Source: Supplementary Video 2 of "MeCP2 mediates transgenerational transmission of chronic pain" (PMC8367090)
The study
The authors give mice a chronic constriction injury (CCI, loose ligatures around the sciatic nerve) or a sham operation, breed them with naive mates, and study pain behaviour and the primary somatosensory cortex (S1) in the offspring, which were not themselves operated on as parents were.

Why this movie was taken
It is in vivo two-photon imaging through a cranial window over S1, layers 2/3, in an awake offspring of a CCI mother; a companion movie shows a sham offspring. A virus expresses the calcium sensor GCaMP6f under the CaMKIIα promoter, so glutamatergic neurons are labelled; grey level is GCaMP6f fluorescence, brighter when calcium rises. Single panel, one x–y plane, 940 nm excitation. A 2 s, 0.1 mA shock is given at the base of the tail; the words “Tail shock” should mark its duration. Acquisition was 60 Hz at 256 × 256 pixels, but the playback speed and scale are not stated, and the wide frame may be stretched.

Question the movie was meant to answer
Does fluorescence in these neurons change around the tail shock, and if so in which cells, when and by how much?

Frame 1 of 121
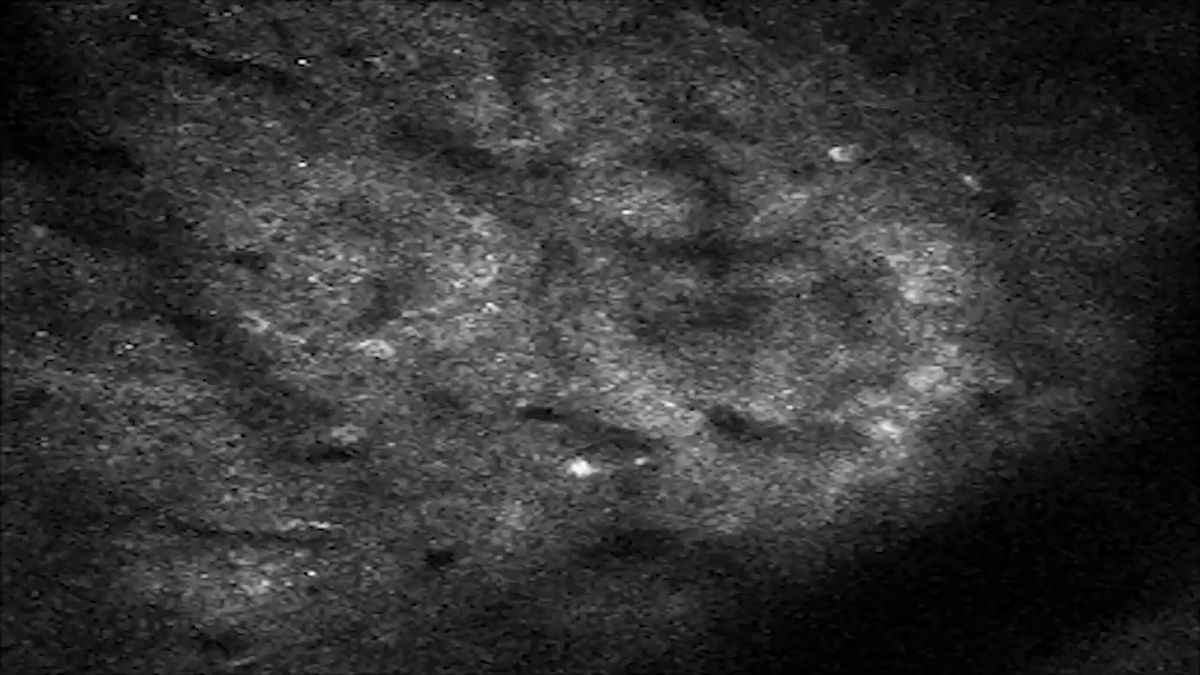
Excitatory neurons in layers 2/3 of the somatosensory cortex appear to be at a low level of activity, with a diffuse glow of GCaMP6f across their tangled dendrites and axons (the neuropil) and only a few cell-body-sized spots standing out. These neurons take in touch and noxious input that, from other work, climbs from the spinal cord through the thalamus to layer 4 and then reaches them, and they pass it on to other cortical areas. When such a neuron fires, voltage-gated channels admit calcium, which binds GCaMP6f and raises its fluorescence within tens of milliseconds; the signal then fades over some hundreds as calcium is pumped out, so a brief burst outlasts its spikes.

The dark bands and gaps threading the neuropil are probably blood vessels, and the dim margins may be weakly infected or shadowed tissue. The brightest compact spot and the fainter, ring-like one nearby could be neurons firing now or simply cells rich in sensor; one frame cannot separate these. No "Tail shock" label is shown, so this serves as a provisional baseline. The shock will test whether this offspring of a nerve-injured mother recruits scattered neurons, or much of the network, though only comparison with the sham offspring could show an inherited difference.

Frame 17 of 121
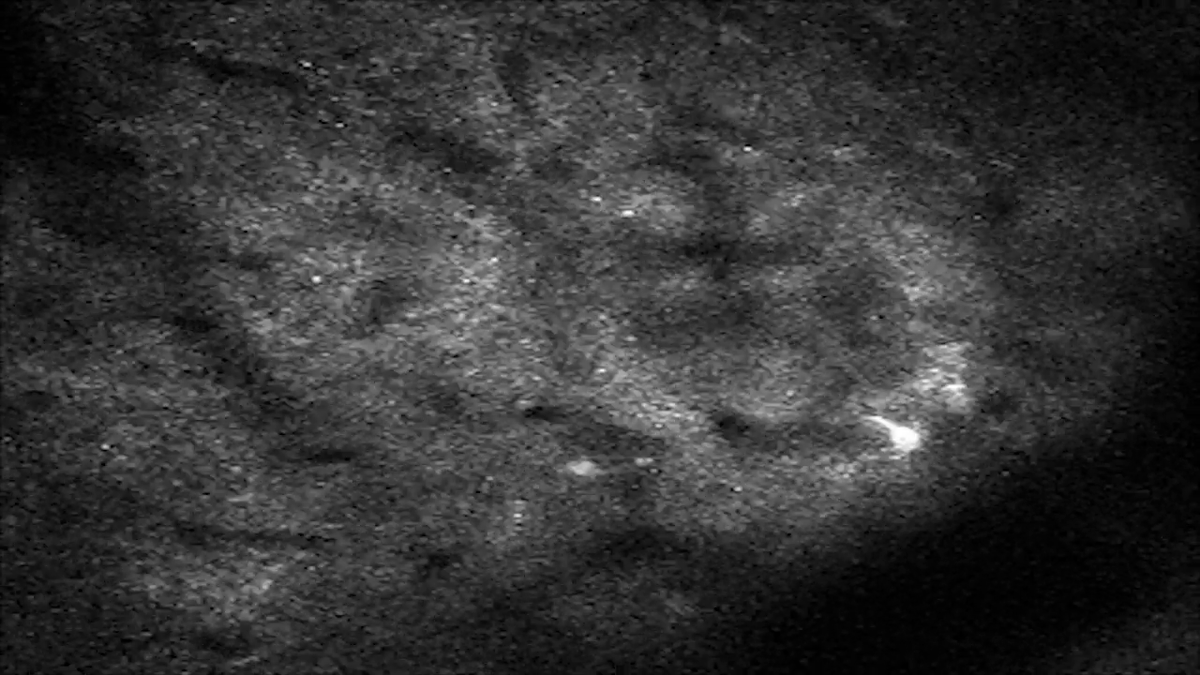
One excitatory neuron near the dark edge of the field has probably just fired a strong burst. Its cell body and one short process now far outshine the neuropil, and both were much weaker in the picture before. The movie holds each picture for about three frames, so the rise fits within one such step but its true speed is hidden. Calcium probably entered the process, likely a dendrite, as action potentials spread back into it. A slight drift in this awake mouse could contribute, but the vessels and neuropil move by only a tiny fraction of a cell body, which favours a real calcium rise.

Its neighbours along that edge flickered earlier and still glow, while the ring-like cell faded. A spot on the opposite side of the same neuropil patch faded, returned briefly and is fading again. All of this suggests cells that were active rather than merely rich in sensor. The compact spot dims gradually but persists, so calcium probably contributed to its early brightness, though much sensor may too. No "Tail shock" label appears, so this looks like sparse spontaneous firing, typical of awake layer 2/3, and the baseline is not silent. Any shock response must exceed such isolated bursts.

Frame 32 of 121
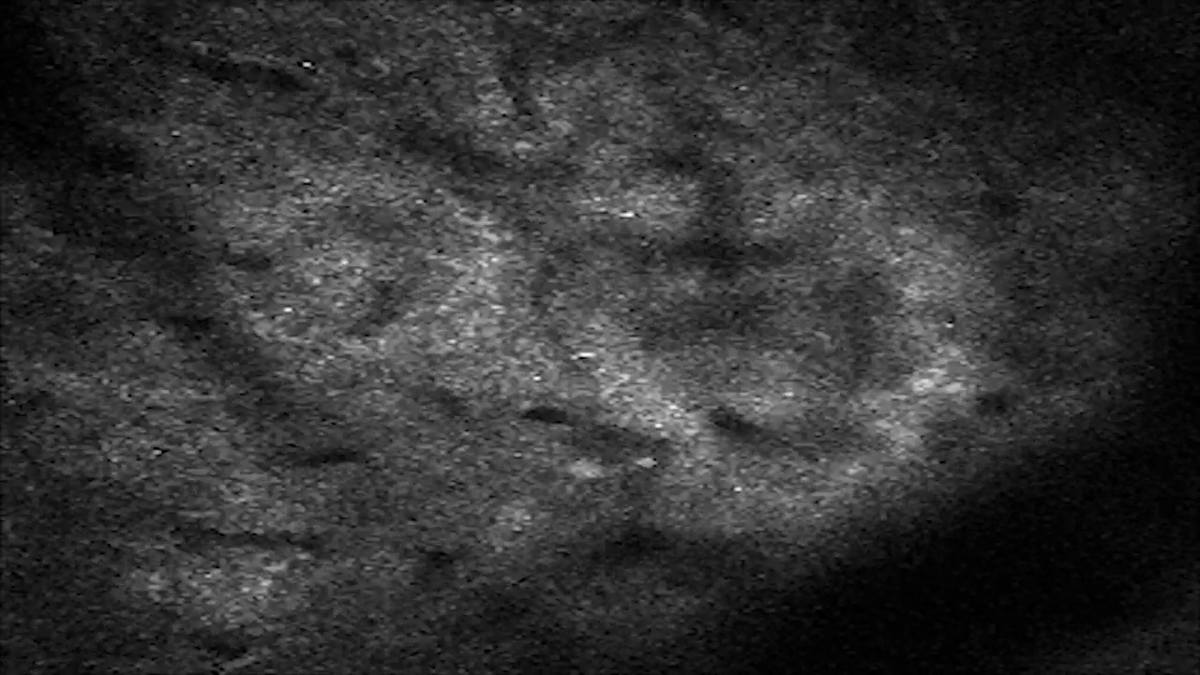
The bursting neuron has returned to near its resting level, probably because it stopped firing and its pumps and exchangers cleared the calcium. Its signal falls a little with each new picture, losing about half its excess within two or three of them, and the cell body is now hardly brighter than the surrounding neuropil. The process disappears while the cell body still glows faintly. That fits a thin dendrite, whose large membrane area for its volume speeds calcium removal, although a weaker signal there would also vanish first. The vessels and neuropil stay nearly in place, so this full rise and fall supports a calcium transient over a lasting focus change.

As this neuron faded, a short, elongated profile beside a nearby dark vessel lit up and then dimmed, probably a stretch of dendrite or the edge of another active cell. The compact spot keeps dimming and has now lost roughly half of its starting excess over the neuropil. Abundant sensor alone would not fade like that in a steady plane, so part of its early brightness was probably calcium. The wider neuropil shows no shared rise and no "Tail shock" label has appeared, so the network still shows brief, scattered spontaneous activity.

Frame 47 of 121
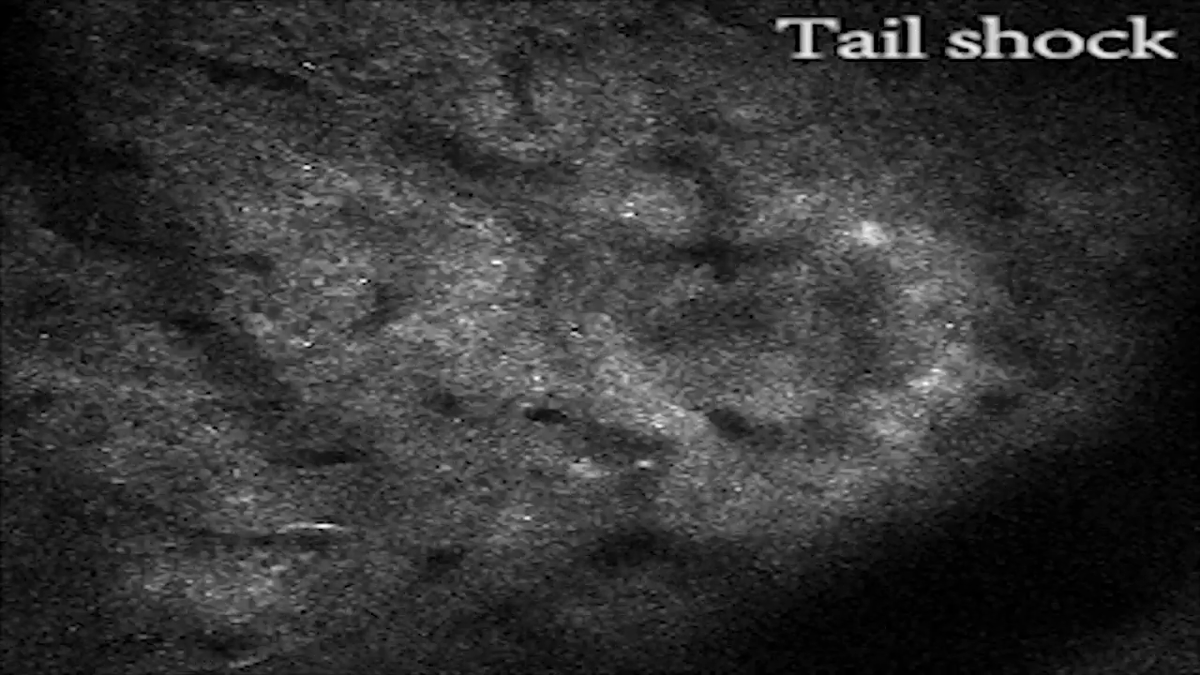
Two excitatory neurons fired before the shock was marked, and the network shows no clear shock response yet. One, on the upper rim of the neuropil patch, begins as a faint glow, then brightens sharply, probably from a burst of spikes. A smaller cell-like spot nearer the dark margin brightens at about the same time. Shared cortical input, perhaps linked to movement or arousal, could drive both, though coincidence is possible.

By the time "Tail shock" appears, the smaller spot has largely faded and the larger neuron is already declining. It keeps dimming under the label, as expected when calcium is cleared after firing stops. If the label is accurately timed, the shock did not trigger this burst.

A thin line beside a vessel on the far side of the field, probably a dendrite or axon, also lit before the label, and it weakens and strengthens again during the shock. A slight focus shift could explain that flicker. The wider neuropil shows no shared rise, so any broad recruitment must come later.

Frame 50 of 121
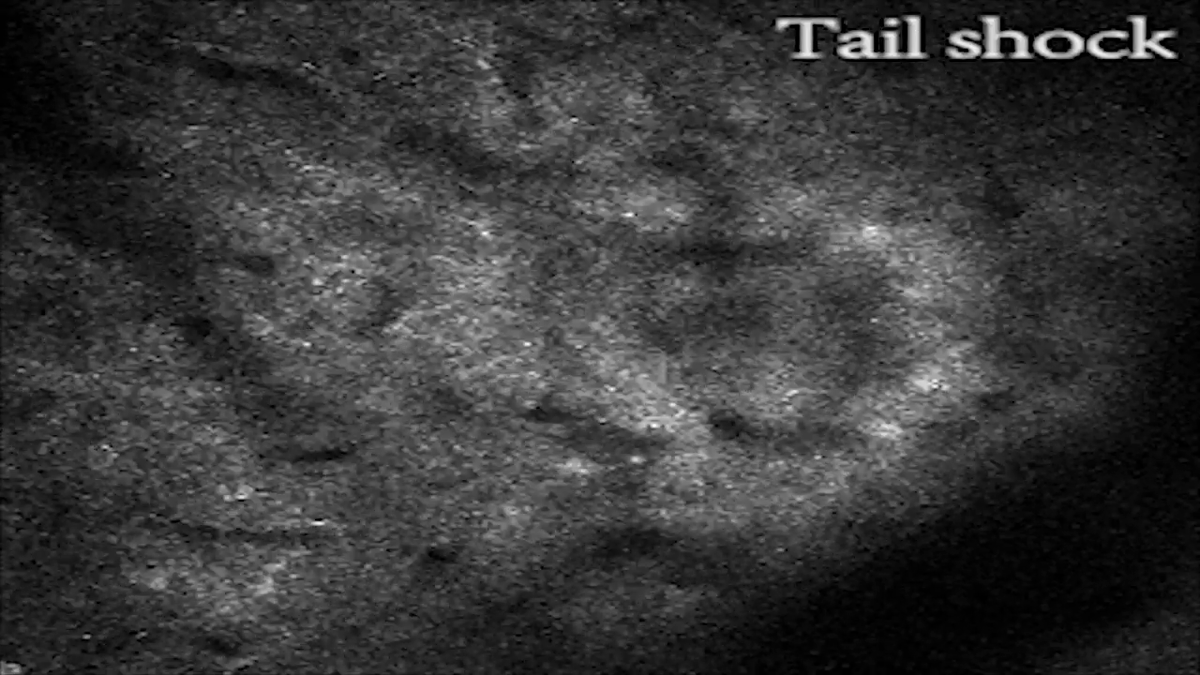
The first change tied to the shock may be starting while the label is still on: the tissue shifts slightly and fluorescence begins to rise, but only in the lower part of the field. There the neuropil is about 10–20% brighter than before, well beyond the 1–2% drift of the baseline, while the upper patch rises by only a few per cent. The same lower region slips by a small fraction of a cell body and its vessels change outline, whereas vessels above keep their pattern. If the field was scanned from top to bottom, this is what a disturbance beginning late in the scan would look like.

The mouse probably flinched or tensed, nudging the brain and bringing a slightly different plane into focus. Some of the brightening could come from that shift, but calcium entry in dendrites and axons may also have begun. Dilation or constriction would not by itself move the tissue.

The thin line beside the far vessel nearly disappears in this region, so it may have slipped out of the plane. Small bright specks nearby and at the field's edge cannot be called shock responses for the same reason. The upper-rim neuron is dimmer, as expected from continued clearance. No cell body has flared yet.

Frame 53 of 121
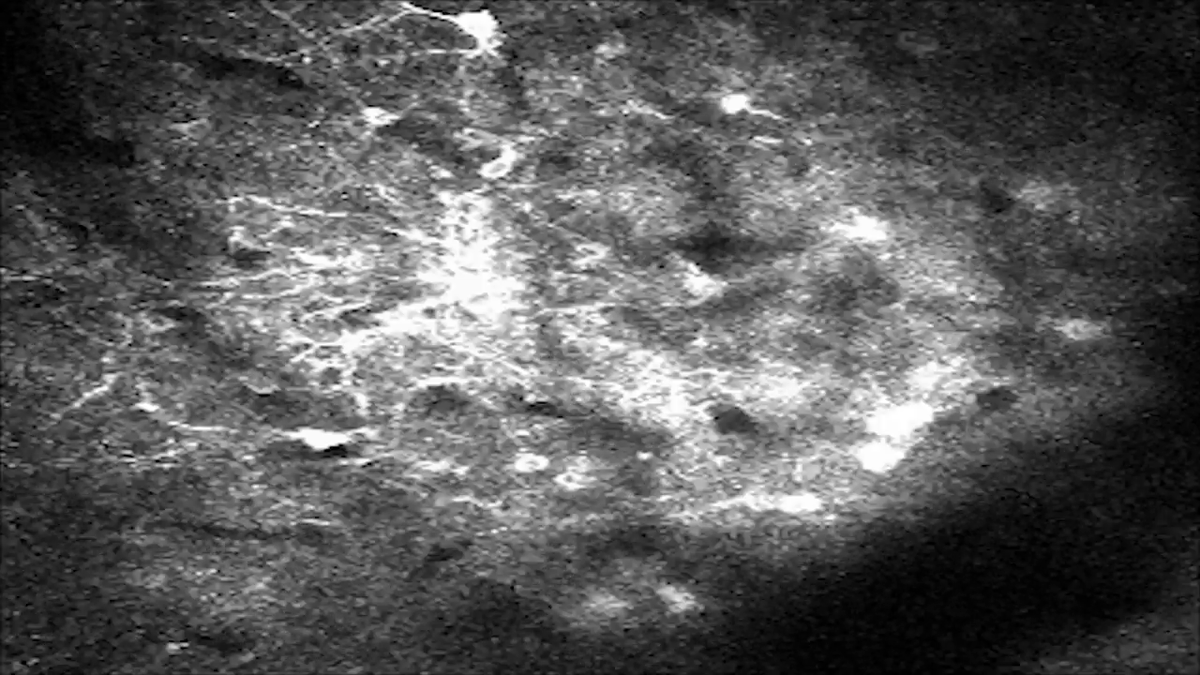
The network is now broadly recruited: many excitatory neurons and much of the neuropil brighten together as the "Tail shock" label disappears. Mean fluorescence across the field is about three quarters above its pre-shock level. Scattered cell bodies light up with their dendrites, and a dense tree of processes in the neuropil patch flares, probably from one or more strongly active neurons partly outside the plane. Some cells appear as rings, as expected because GCaMP6f is largely kept out of the nucleus.

Noxious input through the thalamus, amplified by recurrent excitation, probably drives this. Arousal and movement may contribute; in mouse barrel cortex, running alone raises layer 2/3 activity [PMC6565743]. The tissue slides by roughly a fifth of a cell body, so a focus shift brings some cells into view. However, the neuropil roughly doubles in much of the patch but rises only about 1.4-fold in the lower-left tissue. That uneven rise favours real calcium entry over a uniform brightness change, and its breadth is hard to get from refocusing alone.

The rise follows a weaker brightening seen while the label was still on, so a pure response to shock offset is less likely. If the three labelled pictures span the stated 2 s, the main rise comes over a second after onset, slow for direct thalamic input, though the label's accuracy is unverified. Saturated cells hide their own peaks.

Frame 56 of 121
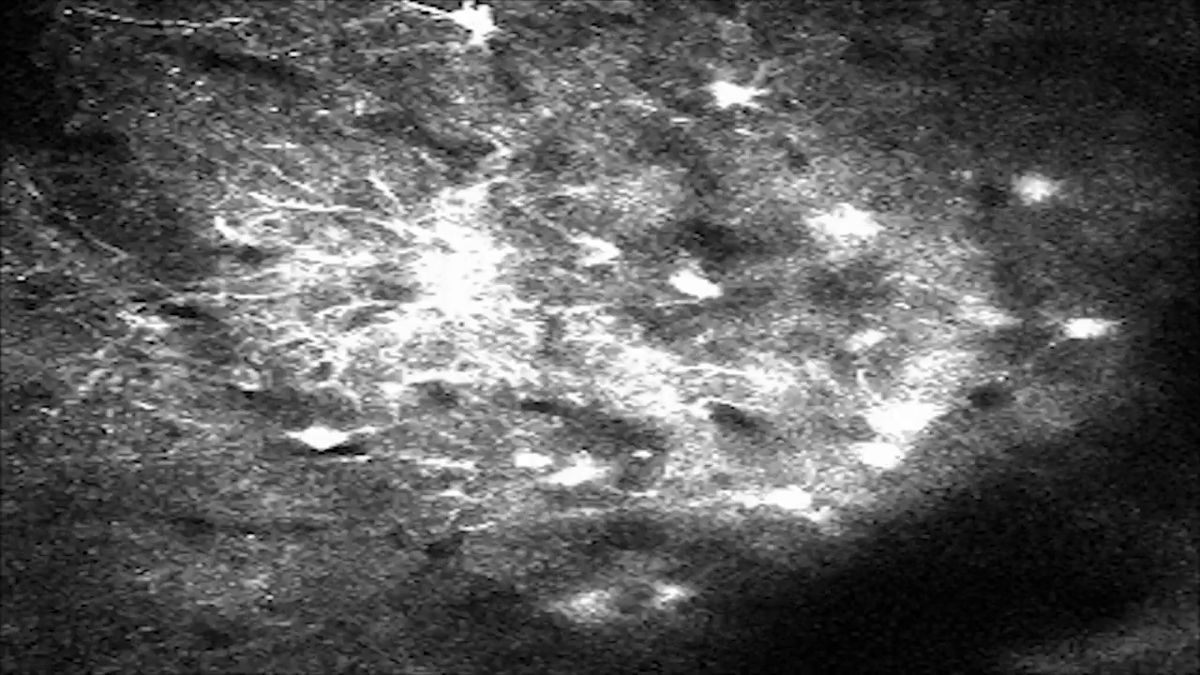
The excitatory network remains strongly active after the shock label has gone, and more neurons are being drawn in. Two cells near the far margin and one at the centre go from faint to bright. The saturated area grows by over half while the field's mean hardly rises, so the gain is in particular cells more than in the neuropil. Recurrent excitation or lingering arousal may be prolonging the firing, although GCaMP6f's slow decay would also keep the signal high after spikes stop.

The mouse is probably still moving, because the whole field slides further, to roughly a third of a cell body from rest, and some changes look like a shift in plane. The ring-like cell above the dendritic tree and another near it fade, fine processes toward the opposite edge drop out, and new thin dendrites appear along the upper rim. Two smaller rings become solid, which could mean the plane now misses their nuclei or that their signal has saturated.

The dendritic tree now converges on a denser hub, suggesting processes of one strongly active neuron whose cell body lies at or near this plane. Vessels near the far-margin cells slide with the rest but stay recognisable, so calcium entry there is likely, though refocusing may contribute.

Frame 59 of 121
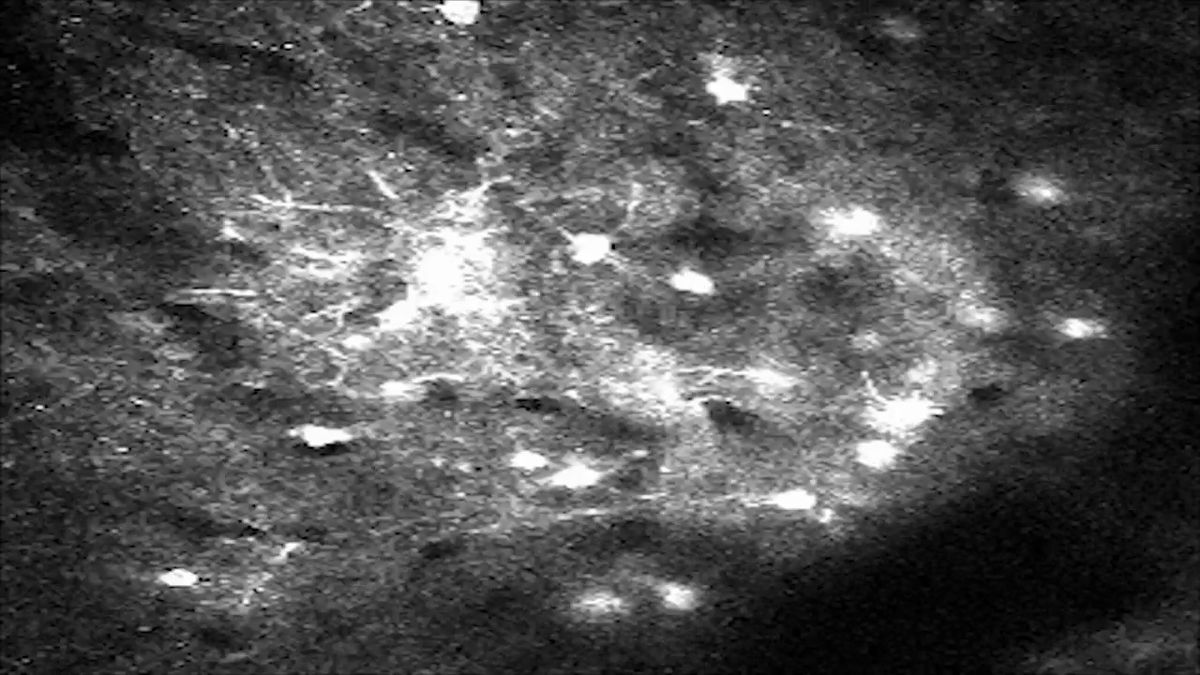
The excitatory network stays strongly active, but its signal is shifting from the fine dendrites of the neuropil toward cell bodies, and mean fluorescence falls by about a tenth. The dense dendritic tree loses many of its thin branches, while its hub and most bright cells around it persist. Thin dendrites clear calcium quickly, so a waning response could look like this. Sideways movement has almost stopped, yet the vessel beside the spindle-shaped cell shortens and the upper-rim neuron loses its process, so a small change in depth may also contribute.

A cell body and a short process appear in the previously quiet lower-left tissue, and the cell between the hub and the central neuron becomes a compact body with thin dendrites radiating from it. Either may be newly firing or newly in focus. Cells near the far margin hold their places beside a stable vessel and remain bright, which better supports calcium staying high after the shock, through continued firing or slow decay of GCaMP6f.

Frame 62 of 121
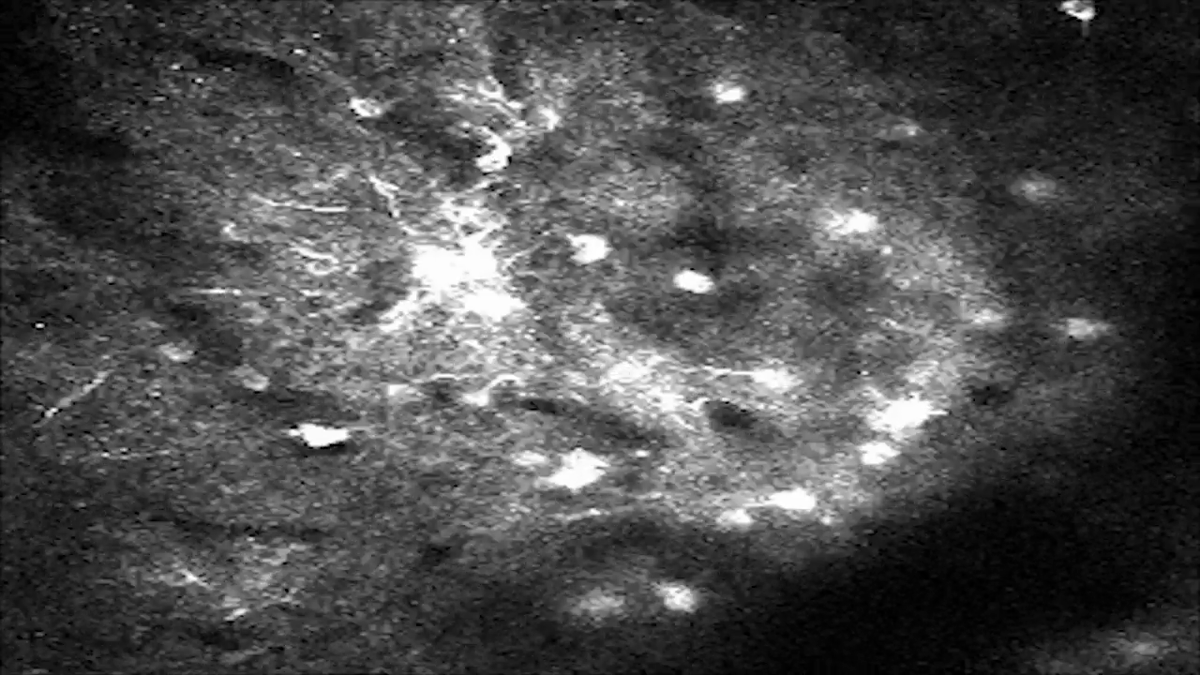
The network is still active after the shock, but some cells may be starting to recover. Two neurons near the far margin dim in place while the vessel beside them barely changes, as expected if firing has slowed and calcium is being cleared, though slight defocus could do the same. The central neuron, the spindle-shaped cell and the hub stay bright, so any decline is uneven.

Other changes could be firing, a plane shift from continued movement, or both. A dark vessel stands out above the hub and the bright upper-rim neuron vanishes. Near that vessel a crescent-shaped cell and a small ring brighten among tangled dendrites. These sit where the two ring-like cells faded soon after the shock, so the same neurons have probably fired again or come back into focus. The lower-left cell body dims sharply and fine branches show beside it; it either fired only briefly or slipped out of the plane.

The hub gains a second bright lobe, so it may hold more than one active neuron, rather than a single cell. Saturation blurs that boundary.

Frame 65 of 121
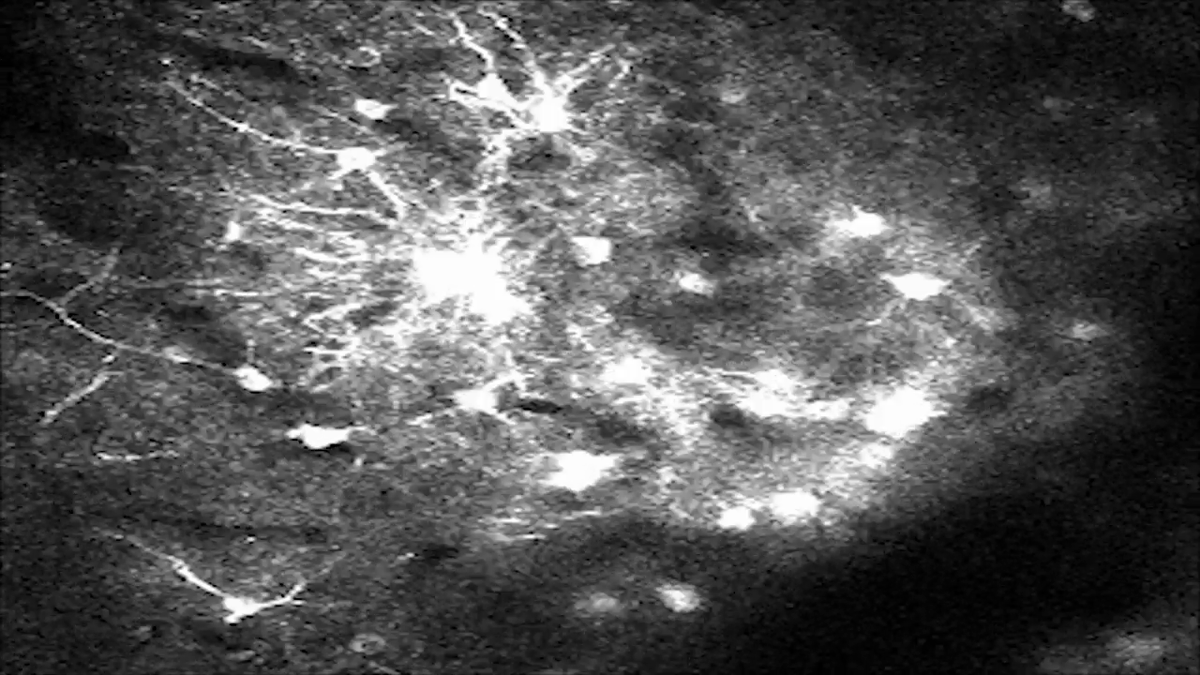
The excitatory network shows more active neurons and dendrites at once than in the previous frame, probably because a fresh wave of firing combines with another change of plane. Mean fluorescence, which had been falling, rises again by about a tenth and the saturated area doubles. Several cell bodies appear together with long, bright dendrites: two on the upper rim, one between them and the hub, one just below the hub and one in the lower-left tissue. The hub also regains its spray of branches. Spikes travelling back from the soma would fill a whole dendritic tree with calcium like this, so these cells are probably firing strongly or have done so very recently.

Refocusing remains a serious alternative. Vessel outlines around the hub change, while a compact neuron beyond the hub and others toward the top fade. Two cells beyond the dark margin barely change, which argues against a uniform brightness change.

The lower-left neuron is not the cell body that lit there earlier: it lies over a cell body's width away, and one of its dendrites now crosses the earlier cell's place. At least two neurons in this quieter tissue have therefore taken part.

